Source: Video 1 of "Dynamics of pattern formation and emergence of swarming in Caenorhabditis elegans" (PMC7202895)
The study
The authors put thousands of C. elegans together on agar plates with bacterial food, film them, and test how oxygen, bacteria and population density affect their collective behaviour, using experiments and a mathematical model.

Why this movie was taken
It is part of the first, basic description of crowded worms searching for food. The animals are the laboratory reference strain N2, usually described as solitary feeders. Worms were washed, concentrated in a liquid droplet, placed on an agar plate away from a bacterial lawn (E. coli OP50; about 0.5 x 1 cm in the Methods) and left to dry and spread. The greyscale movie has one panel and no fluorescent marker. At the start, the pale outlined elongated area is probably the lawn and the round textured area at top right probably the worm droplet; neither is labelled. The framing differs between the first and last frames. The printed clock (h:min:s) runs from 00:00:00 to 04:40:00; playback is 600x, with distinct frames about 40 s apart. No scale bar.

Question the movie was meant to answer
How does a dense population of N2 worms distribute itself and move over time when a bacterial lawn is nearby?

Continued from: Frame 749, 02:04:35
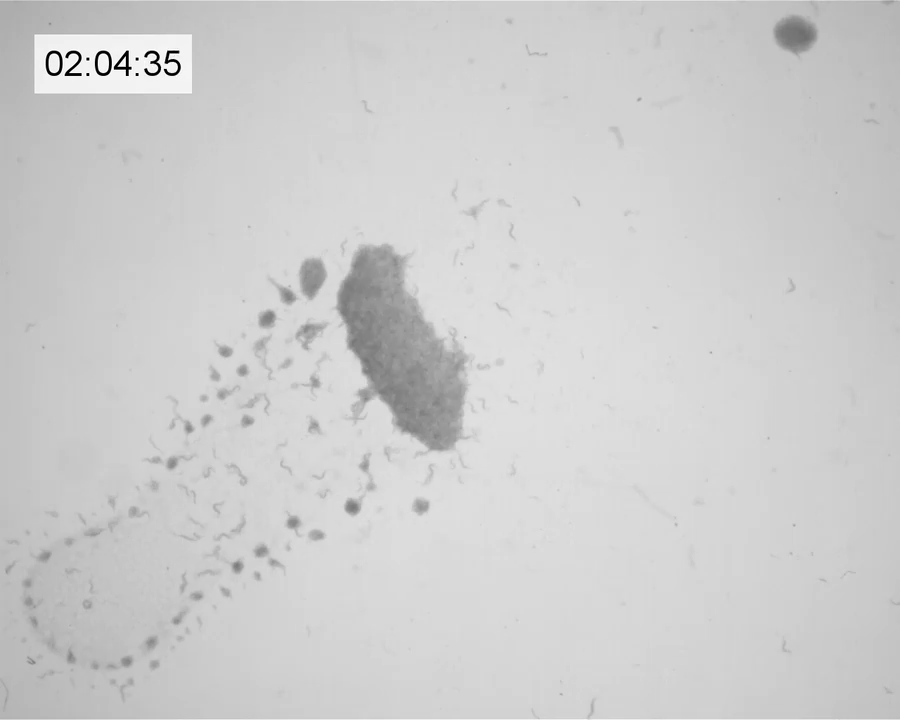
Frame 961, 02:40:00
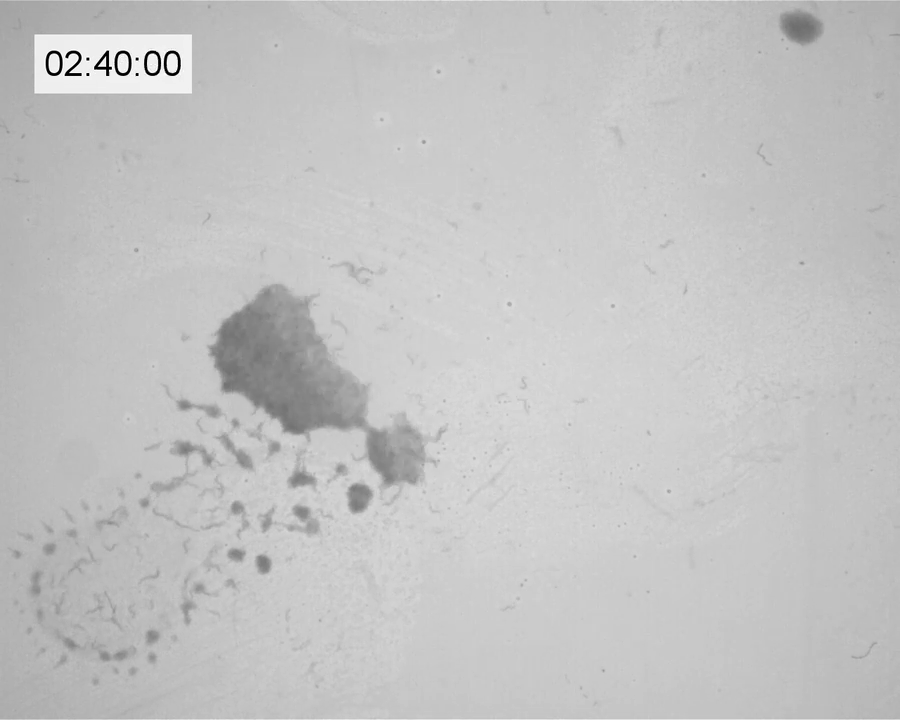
The feeding mass now pivots down the lawn, and uneven advance stretches it almost in two. Its upper half absorbs the pear-shaped cluster, which touches it by 02:10:25 and is blended in by about 02:16, and then sweeps up flank knots and a branched side arm. That half advances by roughly the mass's own width, while the lower end moves less than half as far. The lagging end draws into a tail by 02:27:55, and by 02:40:00 it is a rounded lobe on a thin neck, probably having taken in the nearest small knot.

The upper worms probably keep meeting fresh bacteria and recruits, while those below linger on remaining food or at neighbouring clusters; none of this is measured. Cohesion therefore seems local, perhaps held by worms turning back at edges, and unequal progress can strain the mass. The neck never parts, so this is not yet fragmentation.

Worms also fill the far-end interior, previously sparsely occupied, so the last probable refuge of food is being grazed before the mass arrives. Haze prevents counting stragglers.

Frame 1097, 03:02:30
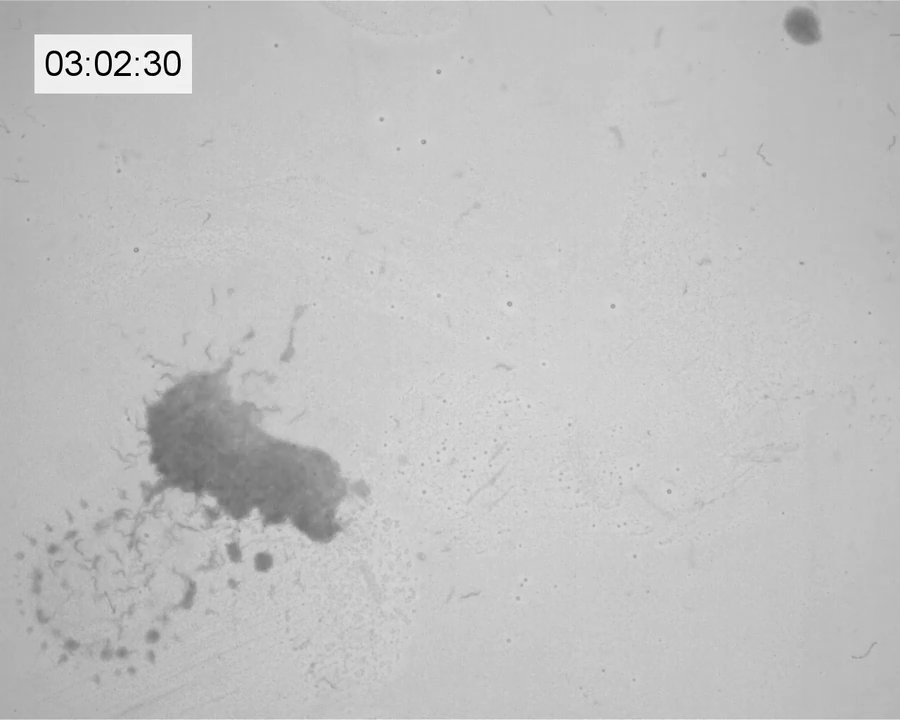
The feeding mass heals its near-split and moves down the lawn as one front, so the neck was only a temporary strain. Worms refill the neck by 02:43:57, as the lagging lobe takes in the round knot beside it; by about 02:55 the lobe has blended back in. Both ends now advance, the whole mass shifting by roughly its own width while swallowing knots and branched streams ahead.

The trailing side stays paler than the leading side, an asymmetry that began as the mass entered the lawn and is not clearly stronger now. It suggests worms are packed more thinly at the rear and pile up at the front, probably where bacteria remain. The rear also sheds animals: a stream at the upper end detaches by about 02:55 and is left behind with scattered single worms, and a small pale tuft lags at the lower end. Cohesion is therefore leaky, and most worms probably keep up by turning back at the rear.

Worms crowd the far-end interior further while the knots ringing it barely move, so the remaining food is probably being grazed from both sides.

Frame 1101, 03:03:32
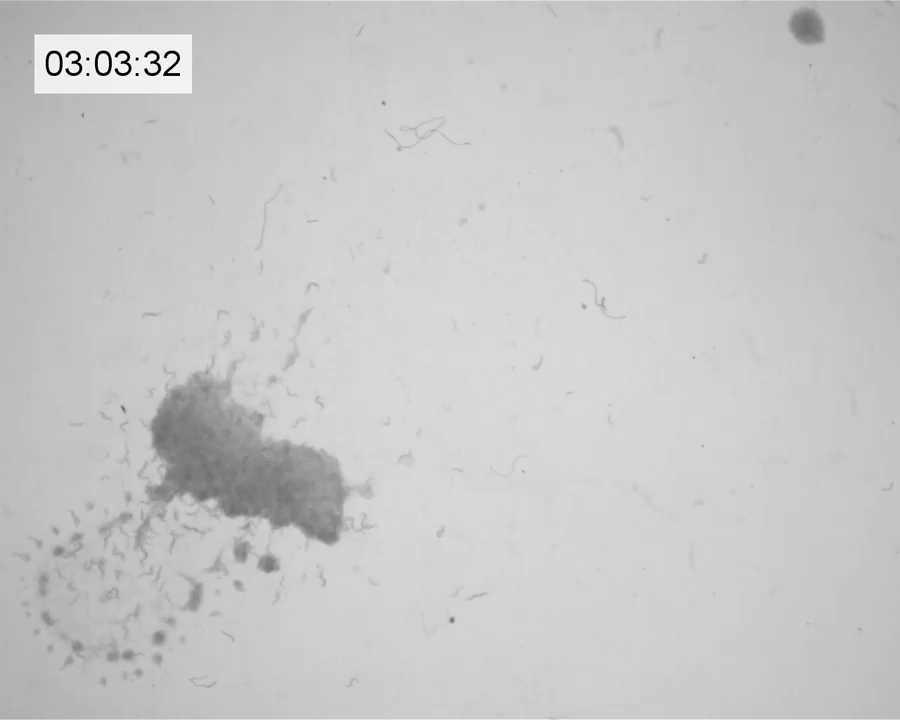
The feeding mass holds its position on the lawn over this minute, while worms at its surface let go and rearrange. Relative to the neighbouring knots it neither advances nor fuses, as expected for a drift that takes many minutes. The short projections that fringed its upper, outward end are mostly gone, and separate, curved worms lie just beyond that smoother margin. The detached stream behind the upper end also looks looser, and the round knot ahead has become ragged, with a thin strand reaching toward it from the mass. The haze cleared abruptly in the same step, so lid handling may have aroused surface worms through airflow, vibration or a gas change; the clearer view also reveals animals hidden before.

The paler trailing side persists without the haze, which supports thinner packing there. Many single worms lie on vacated ground, confirming a leaky rear, and the far-end interior remains occupied by worms that are probably still grazing.

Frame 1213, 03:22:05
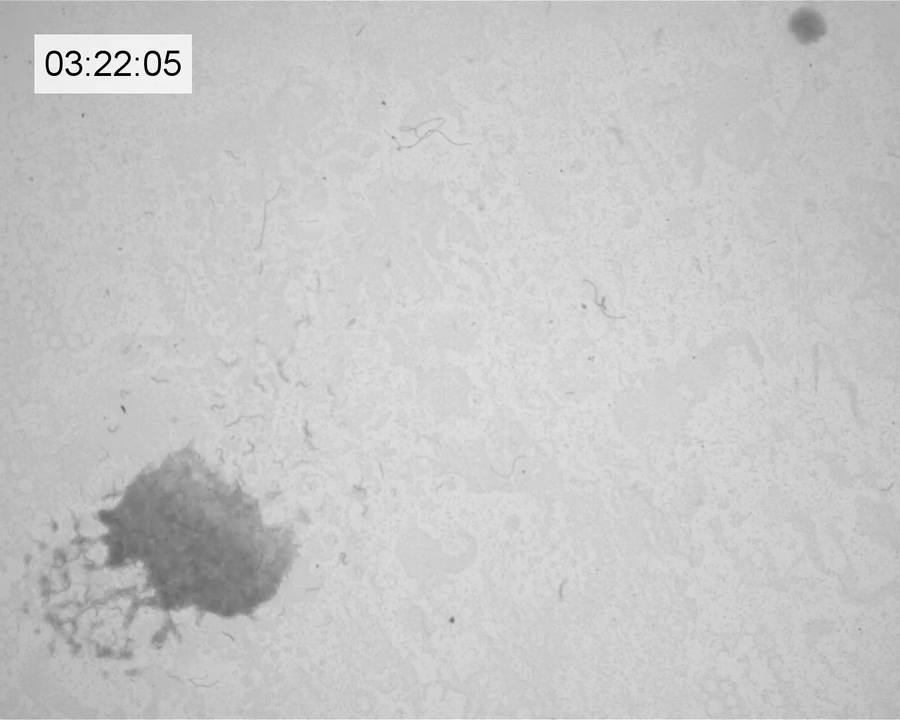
The feeding mass is closing on the far end of the lawn, while the worms already there link into a network that it absorbs. It takes in the two round knots ahead by 03:09:35, then shortens and broadens from a bar into a compact block, probably because the remaining food narrows the front.

Separate worms and knots ahead join into branching chains, already plain in the clear view at 03:12:30, so haze did not create them. By 03:16:02 the chains touch the front and enclose a small patch of open lawn, which worms fill by 03:18:57. The far-end worms are thus no longer just scattered grazers. Rising density, contact and local oxygen loss could favour linking, as could thinning bacteria that make worms roam and meet more; shared water films remain possible.

The rear stays paler and turns ragged, and single worms lie behind it, so the mass still leaks as it advances.

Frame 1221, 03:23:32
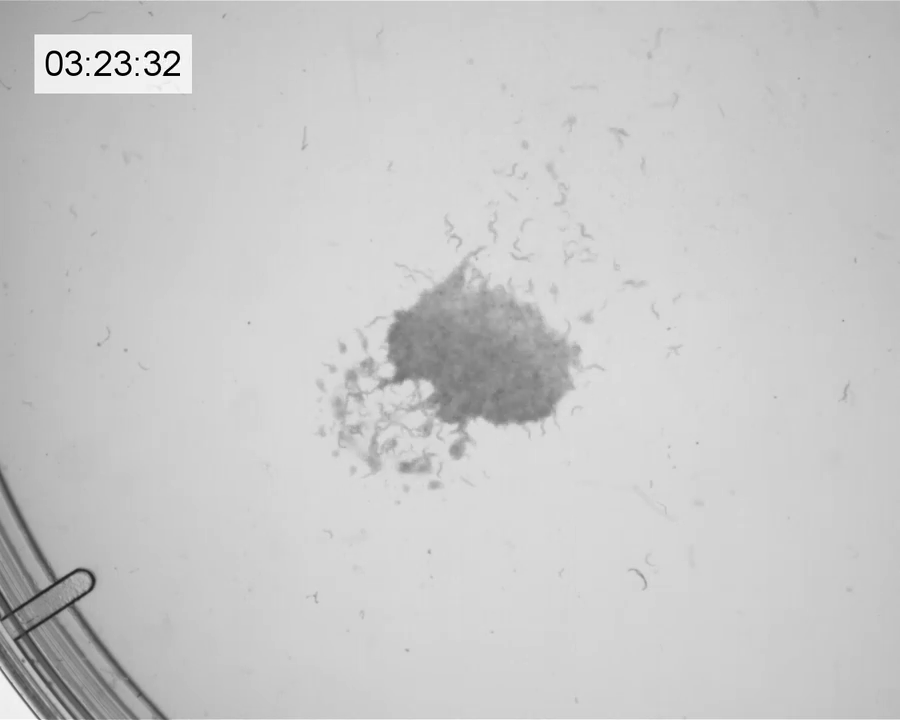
The feeding mass keeps its place beside the far-end worms, while its surface and the network ahead rearrange within tens of seconds. The plate was shifted and the haze cleared, but relative to the far-end knots the front has barely advanced, consistent with its slow drift.

Between the two clear views, worms at the rear tip draw out into a pointed tuft. Ahead, a branched arm breaks up, leaving a knot near the front, and thin strands re-form across the open lawn. The chains are therefore short-lived contacts between moving worms, and the filling I noted earlier was temporary. The small knots along the far border stay put, probably because food still holds worms there. Lid handling could have aroused some animals.

Single worms are densest just behind the mass and sparse beyond the far end, which fits shedding from the rear. Residual bacteria may also slow stragglers there, but grazing is not measured.

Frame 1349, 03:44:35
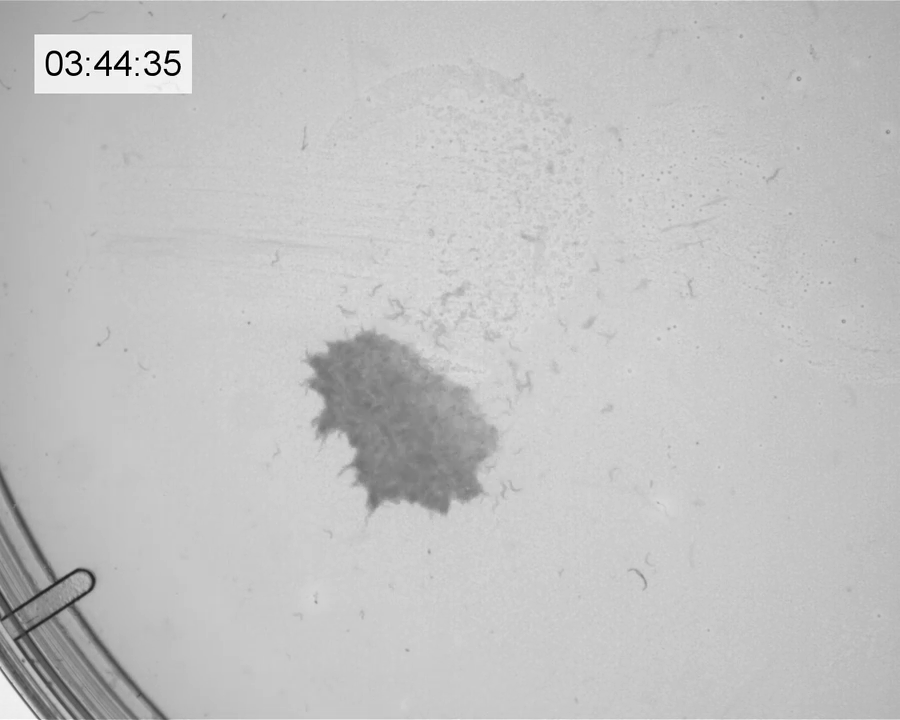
The feeding mass finishes absorbing the far-end worms and now occupies the end of the lawn. The far-border knots stay in place until the front reaches them: worms bridge and narrow the open patch by 03:30:25, and by 03:37:30 the network is taken in. This time the filling lasts, probably because the dense front arrives to hold it.

The mass then advances more slowly, and its leading margin grows a fringe of short, tapered projections, probably worms reaching onto bare agar. Few animals lie beyond them, and loose worms just outside the lower front at 03:37:30 are fewer by 03:41:02, so most probably turn back. Scarcer food ahead could explain both changes, though bacteria are not visible.

The rear opens into gaps, sheds a loose network of worms by 03:37:30 and draws back to a smoother edge, narrowing the mass. Its persistent paleness fits continued thinning there. Returning haze adds texture to the vacated ground, so only the nearer stragglers can be trusted.

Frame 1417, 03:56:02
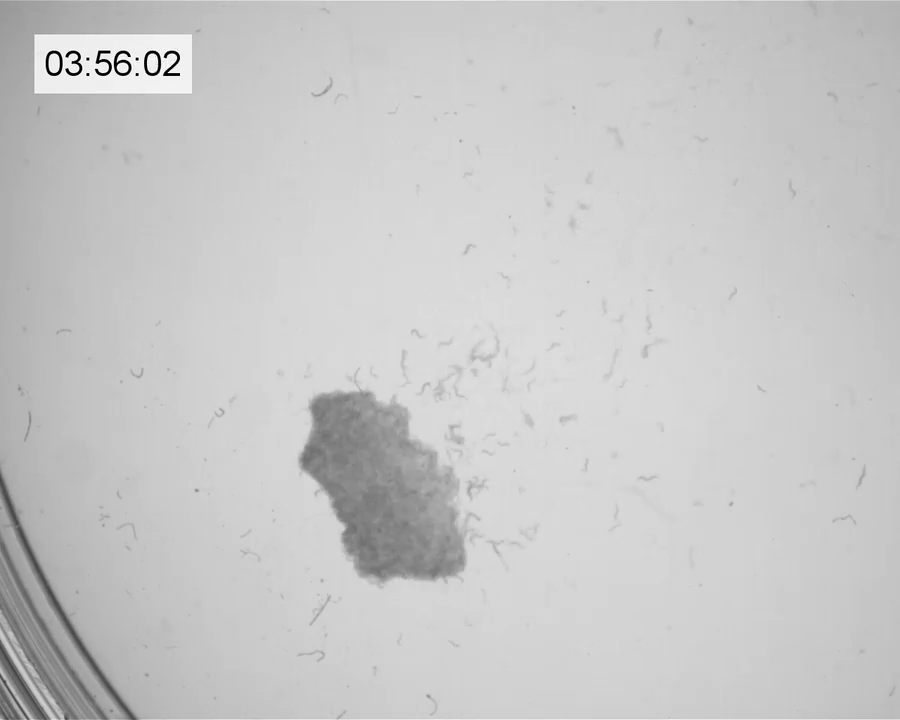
The feeding mass keeps creeping forward as a whole, and its leading half now lies beyond the lawn's original border. While the view is steady, from 03:46:27 to 03:53:57, its rear and leading side move about equally far, so it travels without shrinking and only becomes slightly longer and narrower. The trailing side stays paler, and single worms and small tangles collect just behind it, consistent with continued shedding. Holding together on ground that had no lawn suggests that worms carry bacteria along or keep each other in place; a companion movie of N2 on labelled bacteria shows bacteria concentrated inside the moving group, but here they are unlabelled.

The leading fringe is spikiest at 03:48:32, when it encloses a small gap that soon closes, and projections remain until just before 03:56:02. They then vanish within one step as the haze clears, as surface worms also did at an earlier clearing, so lid handling probably made reaching animals withdraw or lose contact. This abrupt smoothing is weak evidence that worms turned back for lack of food.

A few moving worms lie ahead of the front in the clear views. Other curved marks there appear only with the last clearing and are probably on the lid.

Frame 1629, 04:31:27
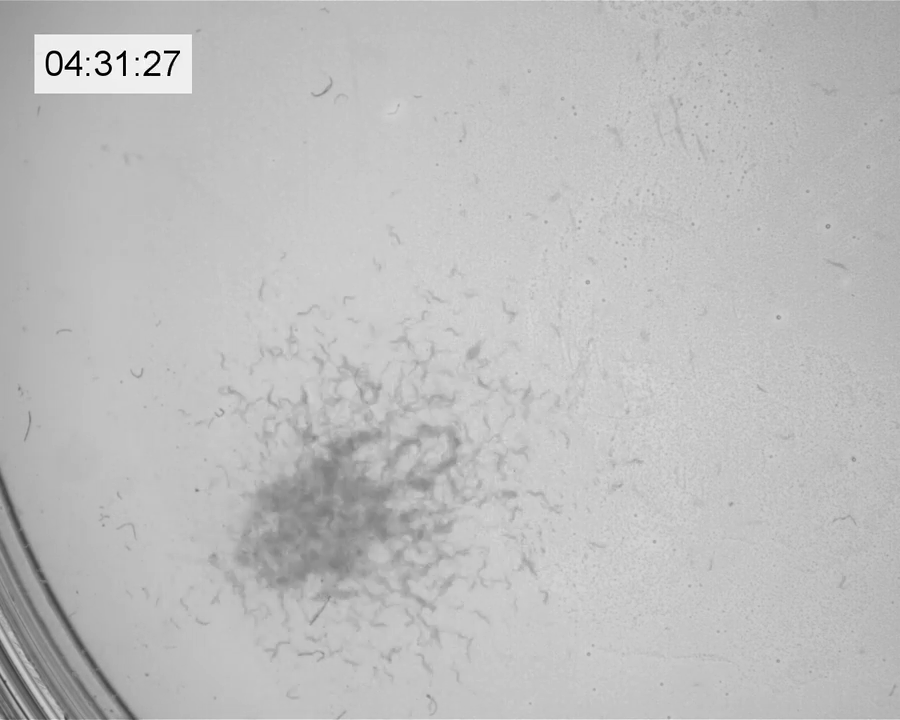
The feeding mass is falling apart, as its worms switch from staying together to leaving. It first creeps on by about two-thirds of its width, so that by 04:19:35 nearly all of it lies beyond the original lawn; it is then rounded, with a fairly smooth leading side while worms fray from the paler rear. By 04:25:25 animals project all round it, and by 04:31:27 only a loosening core remains, trailing into a network and surrounded by single worms, most of them behind and to the sides.

The loss is gradual and starts at the rear, which thins from about 04:12, while the core stays as dense as before until after 04:25. That order suggests that whatever kept worms together fails at the rear first. Probably the bacteria are exhausted, so worms stop dwelling and roam: aggregating npr-1 groups disperse when food is gone (PMC6522220), and a companion N2 movie shows labelled bacteria fading inside the group minutes before it breaks up. Oxygen could also change as bacteria and packed neighbours are lost, but companion movies of crowded N2 on food show thicker clumps at 21% oxygen than at 7%, so rising oxygen alone need not loosen them. Neither food nor oxygen is measured here, and spontaneous arousal is possible. Thus aggregation here looks conditional on food rather than a permanent social bond.

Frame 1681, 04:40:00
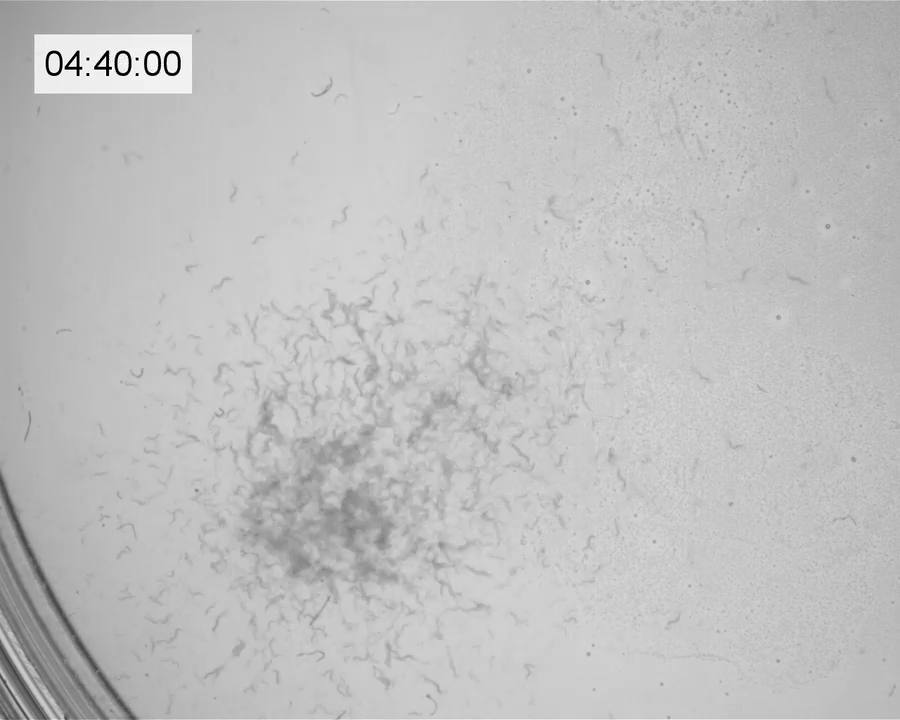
The worms keep dispersing, and the feeding mass now dissolves from within as well as from its edges. By 04:33:57 gaps open through the core and then shift and re-form, turning it into a paler, porous mesh of animals. The core no longer creeps forward relative to fixed marks, while the halo of single worms widens, most densely behind it but now also onto the agar ahead.

Loosening throughout suggests that interior worms are also dwelling less, as expected if food is gone everywhere beneath them. Oxygen inside the group may change as gaps open, but neither food nor oxygen is measured. The spread on all sides looks more like local search than a directed march.

Short strands and small knots still form among the dispersers, and the looped strand behind the core is gone by 04:33:57, so contact now holds worms only briefly. A core survives at the end, so dissolution is gradual and unfinished.

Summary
Thousands of worms leave a drying droplet, find food and become a slowly moving feeding group. Dispersing animals reached the lawn by about 00:14 and stopped first at its border, where bacteria are probably thickest. Border knots merged into a crescent and then a stout bar (01:03:32). From about one hour this mass crept into the lawn, absorbing flank clusters and loose worms (02:03:57), and roughly doubled its pace by about three hours. It took in the networked far-end worms by 03:37:30, then slowed but kept creeping while shedding animals from a paler rear, until by 04:19:35 nearly all of it lay beyond the original lawn. The rear thinned from about 04:12, worms left on all sides by about 04:25, and by 04:40:00 only a porous core remained.

The group moved only about a tenth to a fifth of a worm length per minute, far more slowly than single worms crawl, so its drift probably comes from many biased turns and stops: worms dwell on bacteria and leave or turn back where they are gone. Food loss probably drives both advance and final dispersal. Bacteria are unlabelled here, but in a companion N2 movie labelled bacteria concentrate inside the front, are missing from the rear, and fade minutes before the group breaks up. Carried bacteria could explain why this group stayed together past the lawn. Contact, oxygen and water films could also provide cohesion; none was measured here.

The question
The movie answers the descriptive question clearly, and the mechanism only partly. Dense N2 worms do not stay spread over the lawn as solitary feeders. They accumulate at its edge, cluster (01:03:32), merge into one mass that sweeps from the near end to the far end (02:03:57, 03:22:05), and finally disperse (04:40:00). Some worms remain single throughout, inside the lawn, on bare agar and behind the mass, although counts in clear views show roamers on bare agar falling from about 110 (00:22:05) to about 10 (01:43:32).

The movie does not establish long-range attraction to the lawn, local food depletion or oxygen's role. It is one plate without its own low-density comparison. In companion movies, N2 stay single at low density at every oxygen level shown but link into networks at high density, and forty N2 on a small lawn did not swarm in another study (PMC6522220), so density is probably decisive.

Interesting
1. The moving mass is polarised: its trailing side is paler from about one hour onward (01:03:32, 03:22:05), unlike the small flank clusters, and it sheds worms. Worms may be thinning where food is spent and piling up where it remains. I am confident of the asymmetry, less of the cause. Labelled bacteria in the companion movie match it; sparsely labelled worms would add local turning and exit rates.

2. Border clusters are largest near the droplet and smaller toward the far end (01:03:32). Arrival order may therefore set where the main mass forms and which way it sweeps. I am fairly sure of the gradient, unsure of its consequence. Placing droplets at different positions, or seeding worms evenly, would test this.

3. A compact remnant, though steadily shrinking, persists off the lawn at 03:22:05, whereas the feeding mass later dissolves. Cohesion may thus not always need food, which complicates my food-loss explanation. Trapped liquid or immobile animals are equally plausible, and its final fate is out of view. Higher magnification, viability staining, and controlled drying or oxygen would separate these.

